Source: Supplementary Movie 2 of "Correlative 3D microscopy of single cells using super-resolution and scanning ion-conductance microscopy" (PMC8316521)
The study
The authors combine scanning ion-conductance microscopy (SICM), which maps surface height with a nanopipette without touching the cell, with super-resolution optical fluctuation imaging (SOFI), and test the combination on fixed and live COS-7 cells.

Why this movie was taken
It is the live-cell test of the combined instrument. COS-7 cells were transfected with actinin fused to the photoswitching protein mEOS-2, with no other treatment described, and kept at 37 °C and 5% CO2. It is a 3D rendering, in one panel: the flat coloured image is 2nd order 2D SOFI of actinin (fluorescence intensity), and the grey relief is the SICM height map of part of the cell, with the fluorescence overlaid in colour. No colour key is given. SICM and SOFI were recorded in turn, about 3 min per pair; each SOFI image uses 250 exposures of 50 ms (12.5 s). The printed clock runs from 0 to 15 min. No scale bar; the SICM map is 200 × 100 pixels of 200 nm (about 40 × 20 µm) if, as seems likely, this is the paper's main live-cell example.

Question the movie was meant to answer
How do the actinin signal and the cell surface topography each behave over time, and is there any relation between them?

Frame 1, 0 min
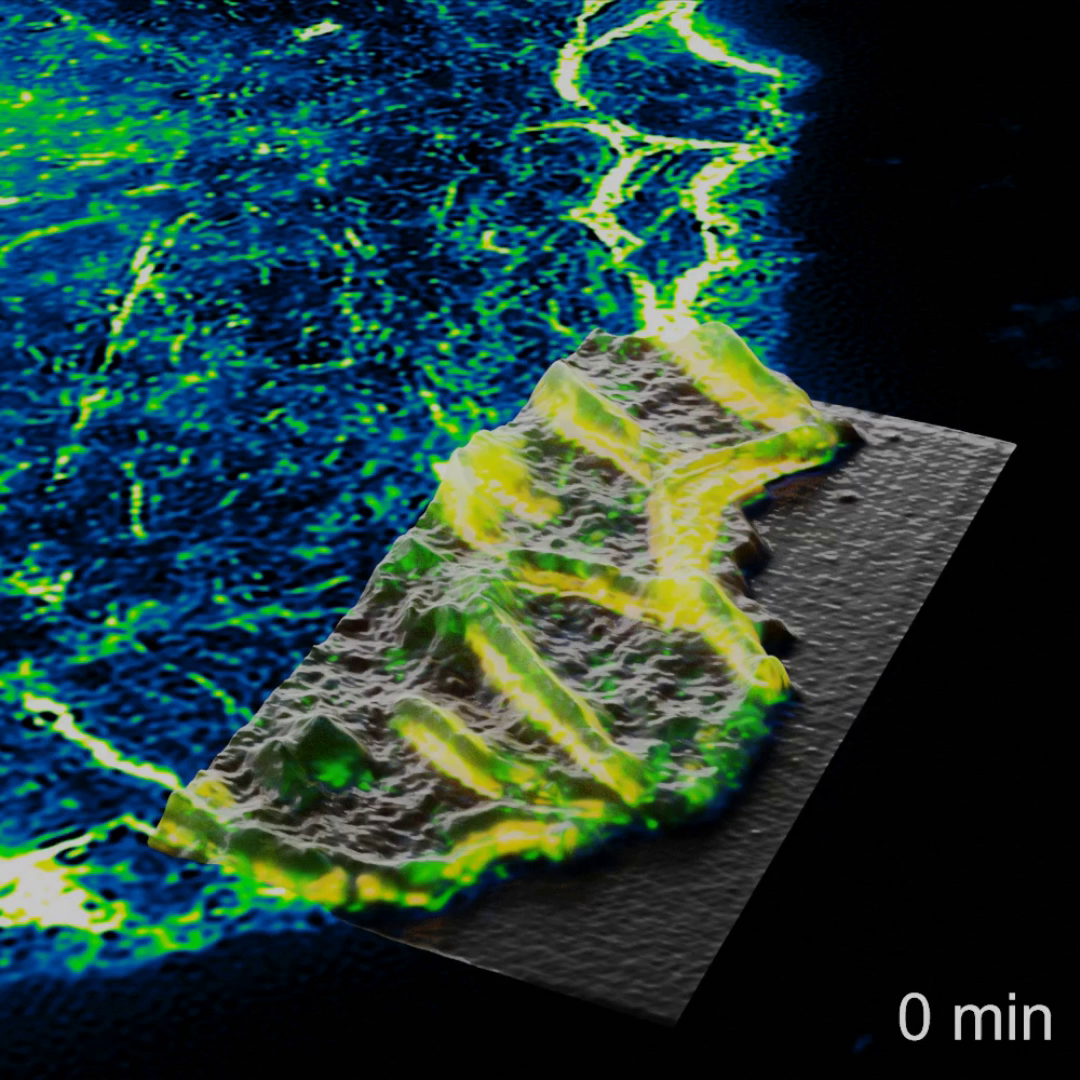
This is the spread margin of a COS-7 cell, a flat, fibroblast-like kidney line whose shape is set by cortical actin beneath the plasma membrane. Actinin, an antiparallel dimer, crosslinks actin filaments into bundles and helps link them to adhesions. At the cortex of other cells it exchanges within seconds [PMC13562302], so bundles can bear load yet still be remodelled as actin polymerises and myosin pulls. Here actinin-mEOS-2 reports where crosslinker accumulates, and the height map reports where the membrane rises; the experiment asks whether the two change together.

At 0 min the cell concentrates actinin in thick, branching bands along its edge, while the interior holds a fine, speckled meshwork and a few straight bundles, probably stress fibres. SOFI exaggerates that contrast because its signal scales nonlinearly with brightness. Within the mapped margin, most actinin-rich bands lie along raised ridges, separated by lower, rougher membrane with little actinin. The match is imperfect. On the long central ridge actinin is densest low on one face, with only a thin line along the crest. Peaked mounds further inside carry only moderate actinin, and small membrane flaps project beyond the concave edge with almost none.

The ridges are probably ruffles or membrane folds supported by crosslinked actin, though membrane draped over thick bundles would look similar. One frame cannot show whether the edge is advancing, retracting or stable.

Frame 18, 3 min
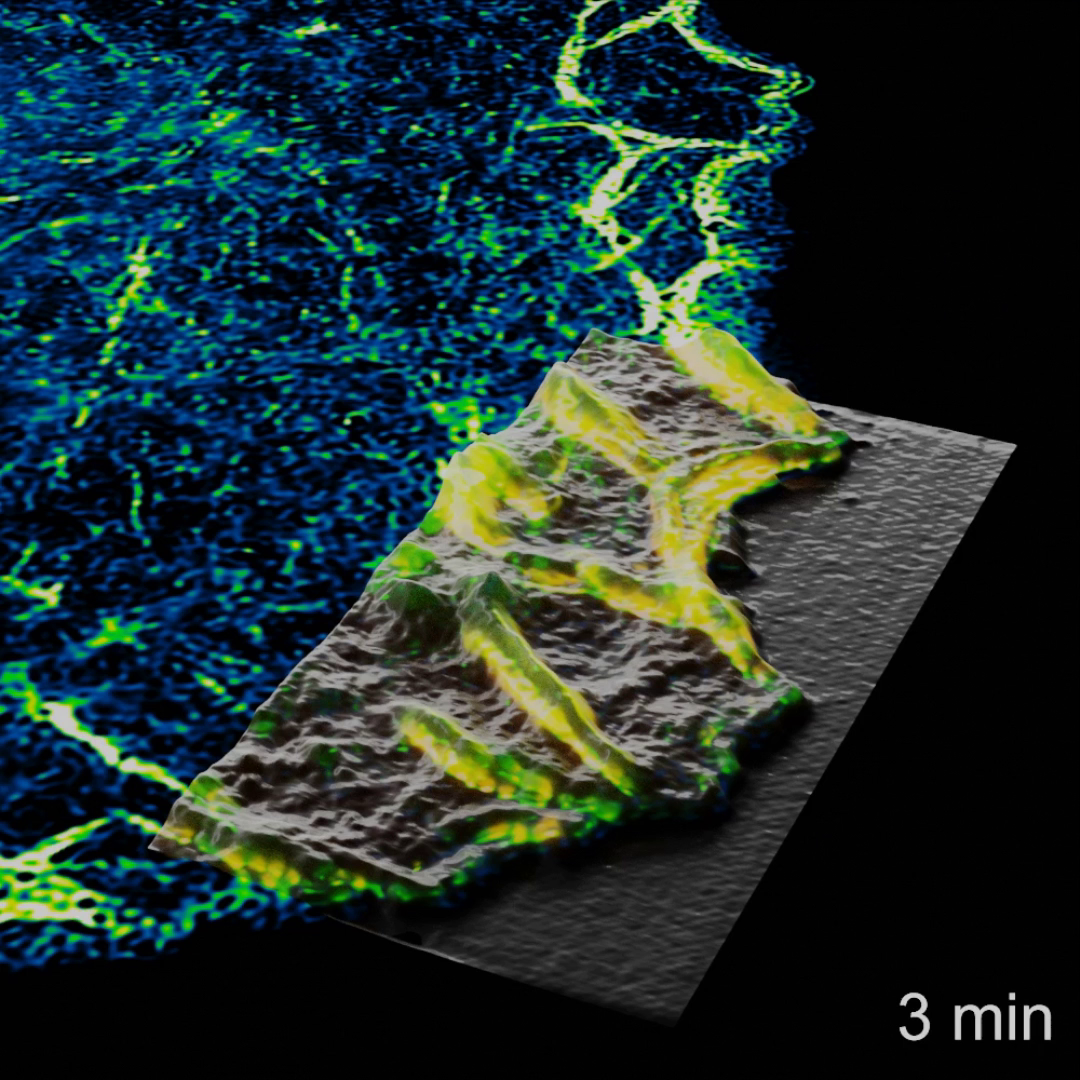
Over three minutes the cell keeps its main crosslinked framework but remodels weaker structures around it. The long actinin-rich ridges and branching edge bands hold their positions, so actin bundles probably stabilise them while individual actinin molecules exchange. This persistence makes free, rapidly folding ruffles less likely for these ridges and favours membrane lying over anchored bundles.

By contrast, the peaked mound inside the lower margin has flattened, and its moderate actinin patch has almost gone. Loss of both together suggests a short-lived actin-supported protrusion that was disassembled, although an organelle moving away beneath the membrane could also lower the surface. Elsewhere height rises without much crosslinker: beside the inner end of the central ridge, folded membrane becomes a broad, rounded mound with only weak actinin.

The free edge also changes shape. The rounded lobe becomes angular, leaving a corner beside a shallow indentation, and loses most of its actinin. On the concave edge the flap nearest this lobe is withdrawn and its neighbour becomes a small hollow cup, still with almost no actinin. Actinin also fades along the lower rim, but the signal is weaker across much of the cell, so bleaching or a focus change may contribute.

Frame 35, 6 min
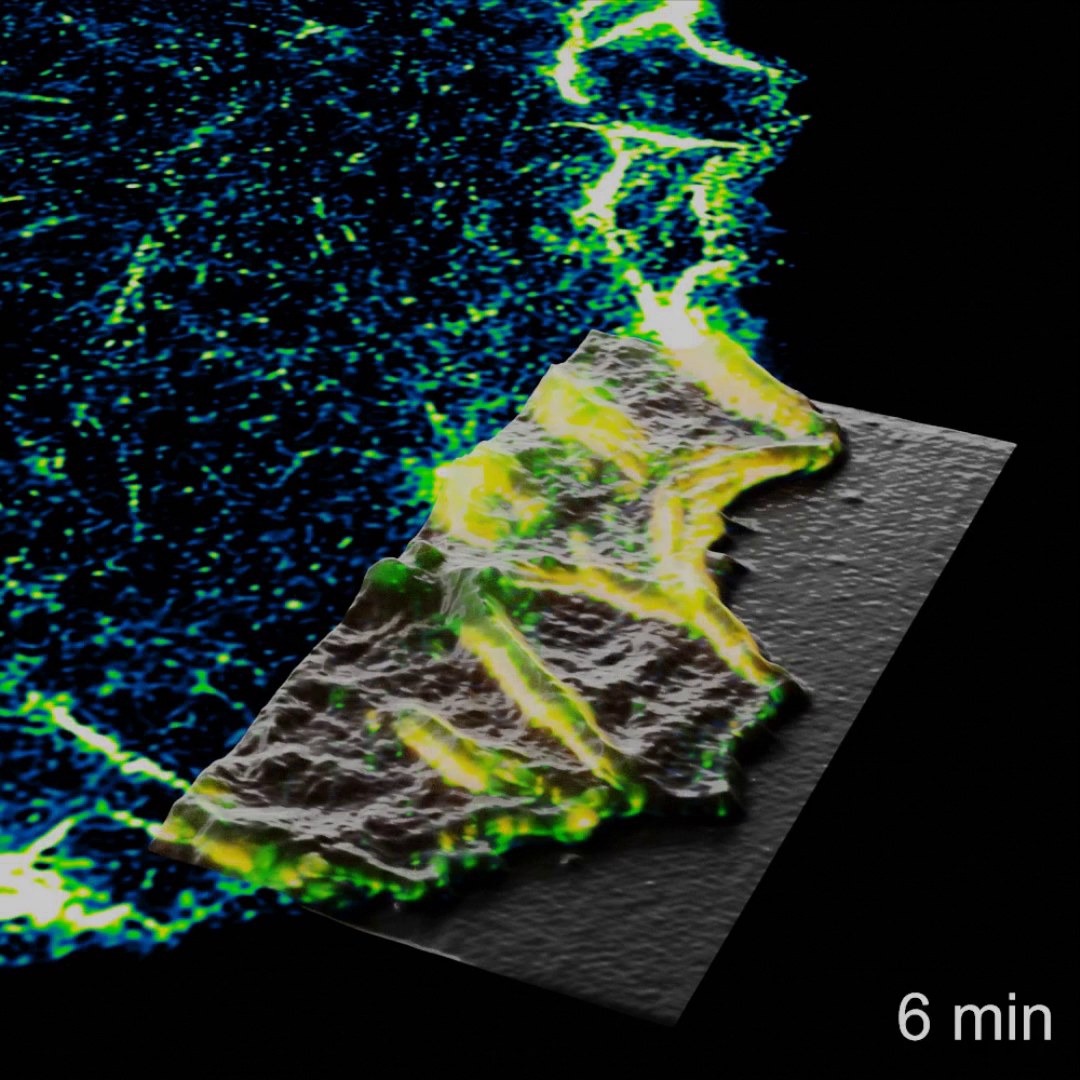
The cell keeps its load-bearing edge framework while the crosslinker signal becomes more concentrated there. Actinin intensifies where bands converge, just above the mapped area and in the lower-left cluster, while the interior meshwork thins to scattered puncta and its straight bundles break up in place. Contraction could be gathering crosslinked actin at the junctions, but mEOS-2 bleaching, sparser blinking or rescaling, amplified by SOFI, could explain much of the interior loss.

Height and actinin partly separate. The ridge nearer the top flattens while its actinin remains and spreads across it, so membrane tension or cytoplasmic volume probably also helps set height. The long central ridge, by contrast, keeps both its actinin and the weakly labelled peak at its inner end. At the map's inner border the mounds rearrange: a narrower, rounded knob with moderate actinin now stands at the border, while the small actinin-rich mound beside it shrinks and dims. The knob may be the 3 min mound displaced inward, a small bleb or a bulging organelle.

At the free edge, a corner with little actinin persists below, and the flaps on the concave edge have shrunk to thin membrane points. These weak projections are being withdrawn while the actinin-rich band behind them stays.

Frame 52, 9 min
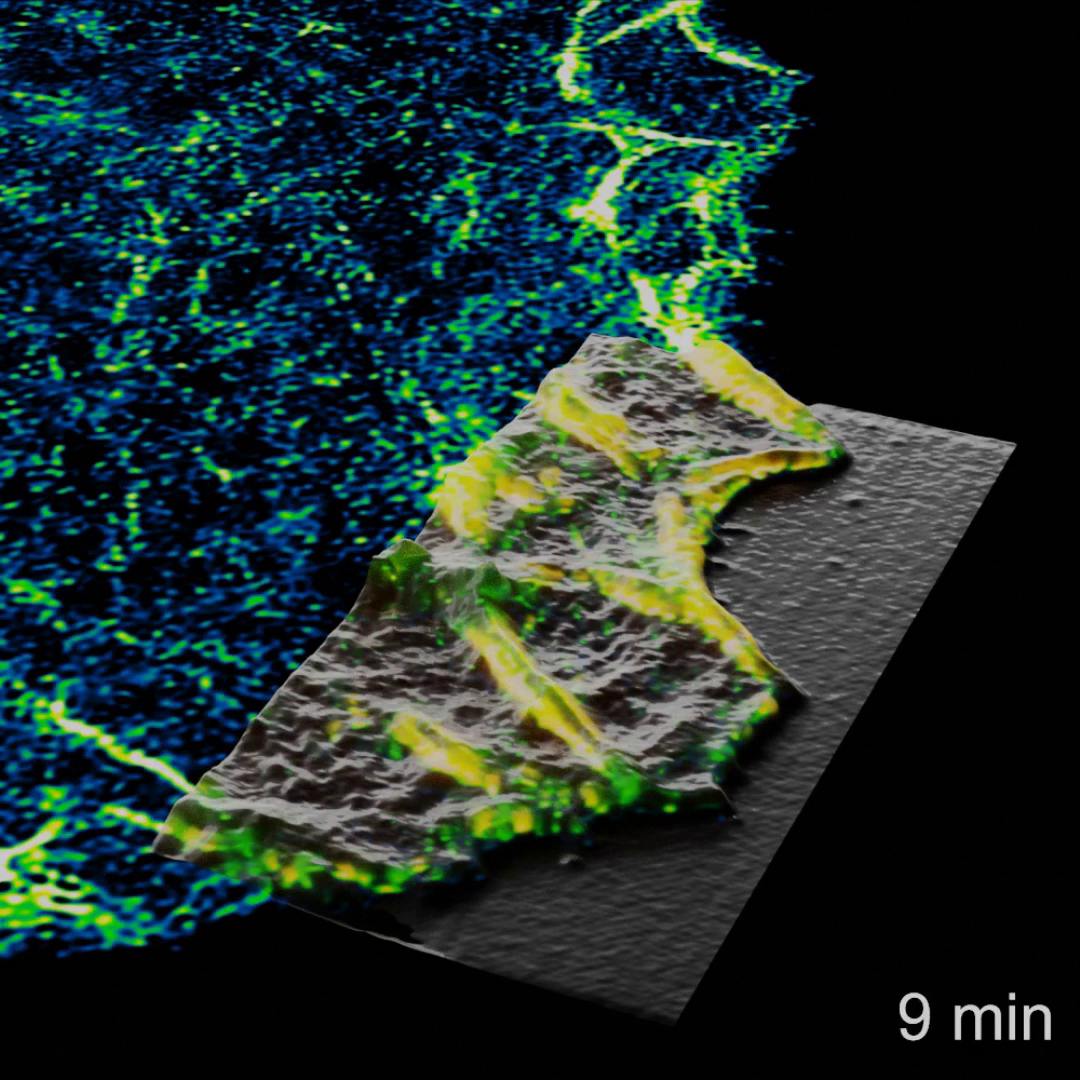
The cell still holds its main edge bundles, but actinin is less concentrated at their junctions. The convergence just above the mapped area and the lower-left cluster dim and resolve into separate strands, while the interior speckle becomes denser and several broken bundles stay in place. This weakens my 6 min suggestion that contraction was gathering crosslinker at the edge. Recovery of the interior signal also argues against bleaching alone, so fluctuating blinking, focus or display scaling probably contributed.

Local remodelling continues. The bundle on the ridge nearer the top no longer reaches the concave-edge band it met at 0 and 3 min, and the band running inward from that edge thins to patches at its inner part, so links between bundles are being lost. Actinin along the lower rim forms discrete patches, possibly small adhesion-linked bundles. An angular peak with moderate actinin now stands at the map's inner border. The border cuts through it, so its outline cannot separate a fold from a bleb, or show whether it is the same structure as the knob.

The long central ridge stays raised and actinin-rich, but the weakly labelled strip on its face begins to narrow. The lower corner, in place since 3 min, sharpens into a thin tip with little actinin as the margin beside it draws in, perhaps leaving an attached point behind.

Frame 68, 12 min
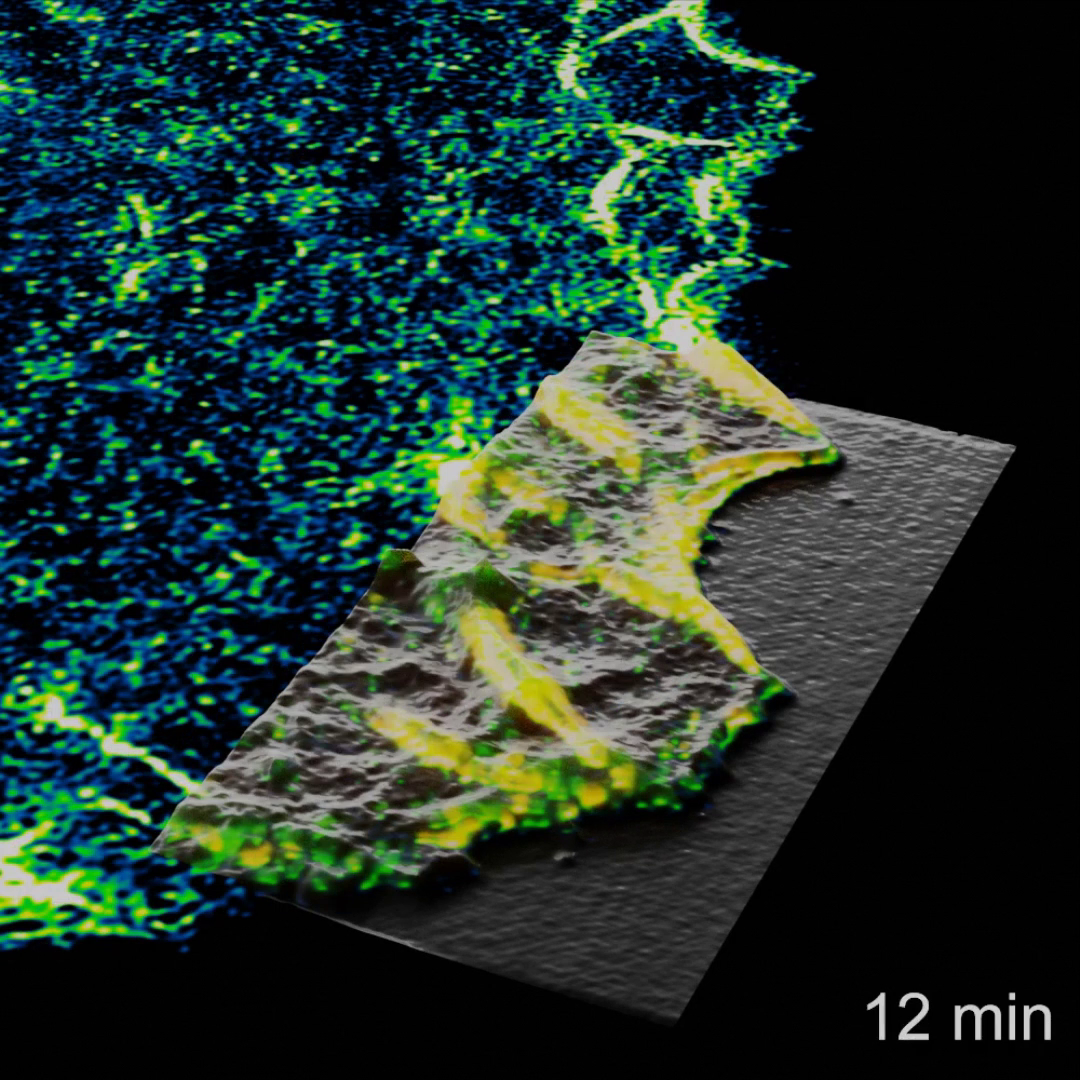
The cell draws in its thin, actinin-poor projections while keeping its bundled framework. The sharp lower tip seen at 9 min is gone, leaving a blunter margin with fine spikes, and the points flanking the concave edge are smaller. This fits my suggestion that the tip was a trailing attachment that then released, although adhesions are not labelled. A small bump has stayed fixed on the bare substrate outside the rim since 6 min, probably membrane left by earlier withdrawal.

Along the lower rim, actinin patches become denser and partly join the short inner band, as if new crosslinked bundles were forming behind the withdrawing margin. Bunching of existing actin as the edge pulls back would look similar. The interior speckle, the lower-left cluster and a focus at the map's upper inner border also brighten, so part of the gain may come from blinking or display scaling.

The peak at the map's inner border becomes smaller as its actinin dims, or moves partly out of the map. The long central ridge persists, but actinin now covers most of its inner half, and the weak strip between flank and crest has nearly closed there. The ridge may be becoming lower and rounder, or crosslinker may be filling in across it; the bundle is stable in place, not in form.

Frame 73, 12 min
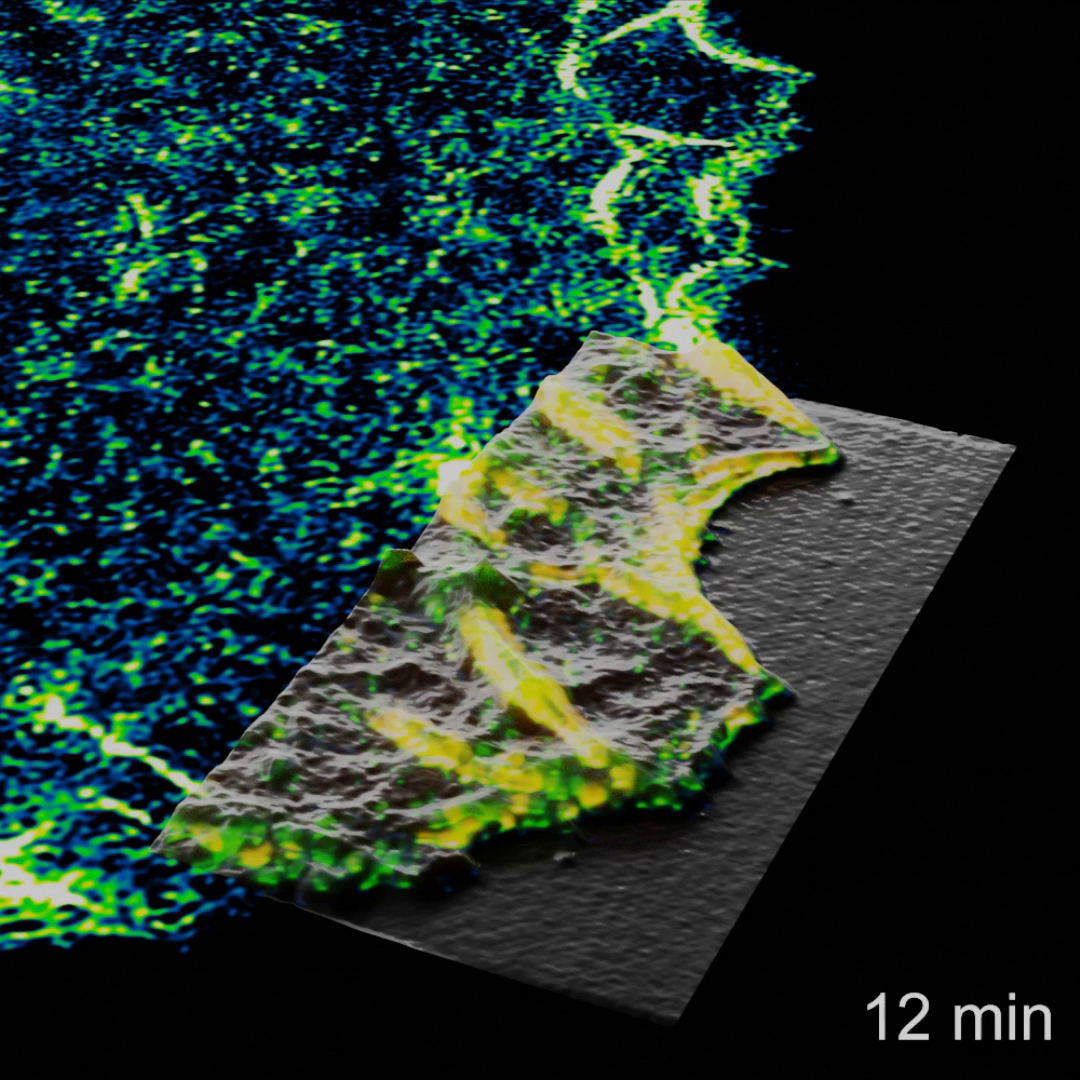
The cell shows no new behaviour here: the clock still reads 12 min, and the actinin bundles, interior speckle, membrane ridges and free edge all match the previous view. This is the same SICM and SOFI pair held on display, so it adds no evidence that the cell has stabilised or that the lower margin has stopped withdrawing.

It also shows how coarsely the cell is sampled. Actinin can exchange within seconds in other cells, and ruffles can rise and fall within a minute or two, so whole cycles could pass unseen between pairs. Because height and actinin are recorded in turn, my statements that the mound and the peak changed "together" mean only within the same roughly 3 min step. They cannot show whether crosslinker loss precedes membrane lowering or follows it.

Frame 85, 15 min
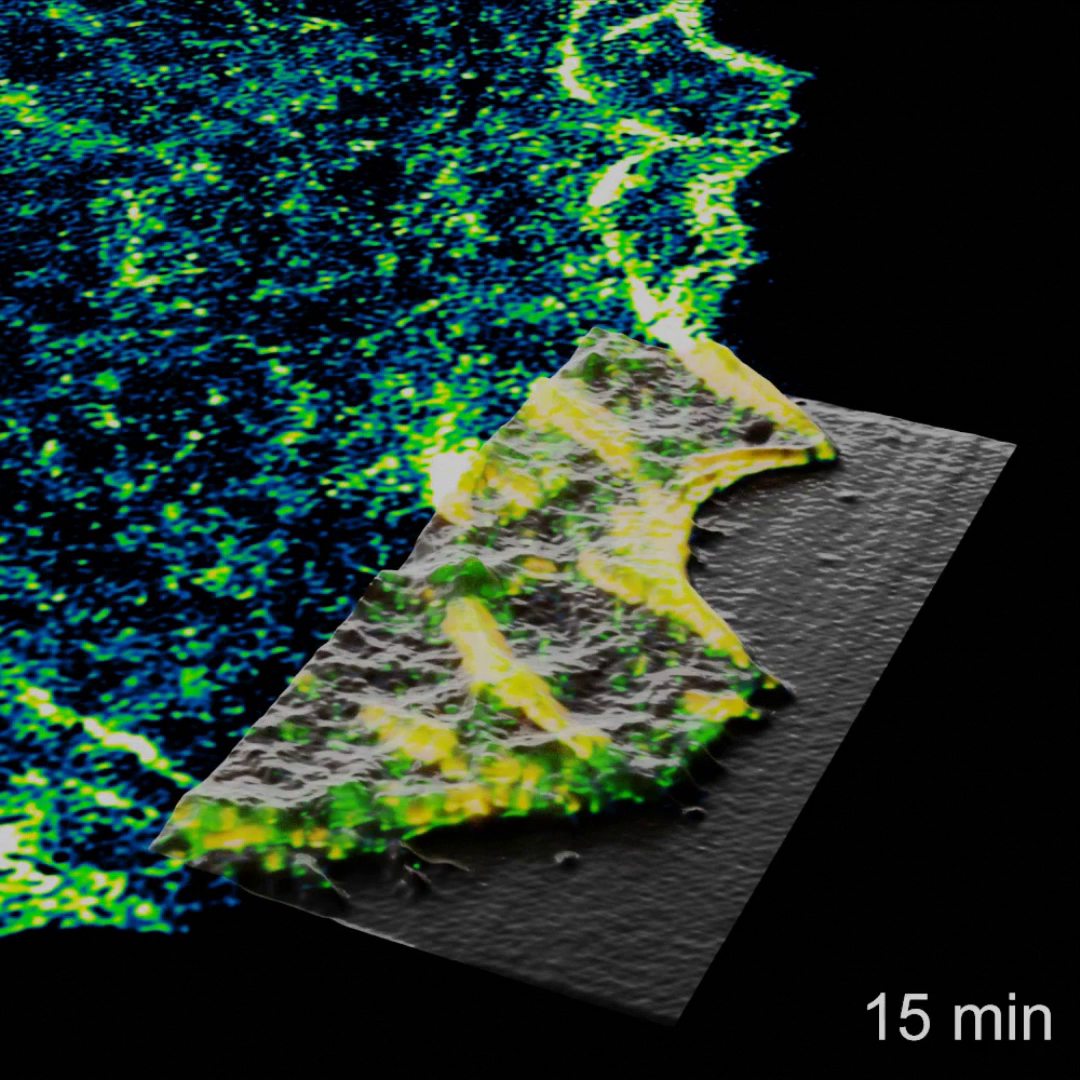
The cell is pulling in its lower margin and leaving membrane behind. The edge has shifted inward along the mapped rim and in the unmapped part beside it, and thin strands with little actinin now lie on the exposed substrate. A new bump sits near where the 9 min tip had been, beside the older bump further along the rim. The strands look like retraction fibres, which other migrating cells leave in their wake [PMC9786993], and they support withdrawal rather than a static edge. Actinin along this steep rim has become a more continuous belt, probably from bundling or compaction of the existing cortex, possibly driven by myosin.

The concave edge also draws in slightly as its actinin band broadens, and a small pit of unknown origin appears behind the upper corner. The actinin focus at the map's upper inner border brightens again while the interior speckle holds steady, so local accumulation is likelier here than a display change.

The inner-border peak is nearly gone, with only scattered actinin in its place. The separate low peak at the ridge's inner end remains and keeps moderate actinin. The long central ridge is shorter, slightly further inward and covered with actinin across its width, as if a looser structure had condensed. Over 15 minutes, actinin and height thus agree best along lasting bundles and poorly in thin projections; cause remains untested.

